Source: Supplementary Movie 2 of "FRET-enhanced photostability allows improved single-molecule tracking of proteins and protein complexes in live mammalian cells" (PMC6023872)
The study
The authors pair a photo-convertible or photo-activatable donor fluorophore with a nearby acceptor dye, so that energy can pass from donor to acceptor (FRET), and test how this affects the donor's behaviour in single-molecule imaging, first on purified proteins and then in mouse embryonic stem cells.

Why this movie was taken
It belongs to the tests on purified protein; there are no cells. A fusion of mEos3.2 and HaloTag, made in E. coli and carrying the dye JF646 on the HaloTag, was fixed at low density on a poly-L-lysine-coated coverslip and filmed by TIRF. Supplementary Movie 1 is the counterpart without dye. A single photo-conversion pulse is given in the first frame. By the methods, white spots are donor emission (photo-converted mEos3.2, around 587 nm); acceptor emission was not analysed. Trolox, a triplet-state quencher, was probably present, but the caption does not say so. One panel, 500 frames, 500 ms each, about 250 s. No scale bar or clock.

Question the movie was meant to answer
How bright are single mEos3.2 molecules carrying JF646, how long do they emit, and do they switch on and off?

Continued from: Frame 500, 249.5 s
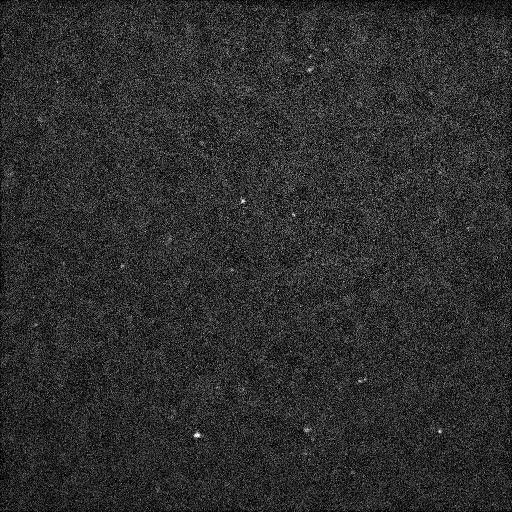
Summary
Violet light converts mEos3.2 to its longer-wavelength form. Each excited molecule may then emit, pass energy to JF646, enter a dark state or bleach. This movie reports only the donor emission.

At 0.0 s about a hundred fixed sites emit. Bright spots fall to fewer than half by 2.5 s and to about a fifth by 9.5 s, as molecules go dark or dim one by one, often within a single exposure. New starts continue throughout, and the first returns at the same sites come by 1.0 s, so switching off is often reversible.

From about 10 s, two behaviours separate. Bright emission thins slowly, from about 20 spots per exposure to 8–10 by 125 s, then stays nearly level. A dim group persists: on ten-second averages roughly half of the original sites emit at 25 s and about forty still do at the end. They brighten independently, usually for one exposure. The largest spot persists but shrinks and swells, so it is probably several emitters.

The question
Switching is clear: fixed sites go dark and return (0.0–1.0, 1.5–2.5 and 10.0–13.0 s), although unresolved neighbours could explain some cases. Other work also found repeated blinking of single mEos3.2 [PMC7536177].

Duration varies widely. Most bright spells last one or a few exposures, while dim sites emit for minutes. The molecule above and left of centre stays above background in virtually every exposure to 249.5 s, though blinking within an exposure is unseen.

Brightness is only relative, because the brightest spots are clipped and photons are not counted.

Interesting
First, the dye-free counterpart (Supplementary Movie 1) behaves very differently. Of its 60–70 initial sites, almost none still emits after 15 s, whereas about forty percent do here to the end; its bright spells are also somewhat shorter on average. That fits JF646 prolonging mEos3.2 emission, as expected if transfer competes with bleaching and off-switching, known for other donors [PMC6338835]. Confidence is moderate: each condition is one field, and matching of light and buffer is not shown. Replicates with acceptor imaging would test it.

Second, survivors did not start dimmer than the molecules that vanished; they settled to a dim level over 10–20 s. About four fifths of persistent dim sites shone brightly in the first 10 s, so the dim light probably comes mainly from converted mEos3.2, not general dye leakage. It could be a quenched donor, with brief brightening when JF646 goes dark; a JF646 derivative on HaloTag is known to blink [PMC13192893]. Donor blinking or several proteins per site remain possible. Confidence is low to moderate. Simultaneous JF646 imaging, or deliberately bleaching JF646, could separate these.

Third, late emission has two sources. Original sites supply most late bright detections, but most distinct sites that flash late are new. The dye-free movie shows fresh flashes at a similar rate, so they probably reflect readout-light conversion or settling rather than JF646. An unpulsed control would test this.

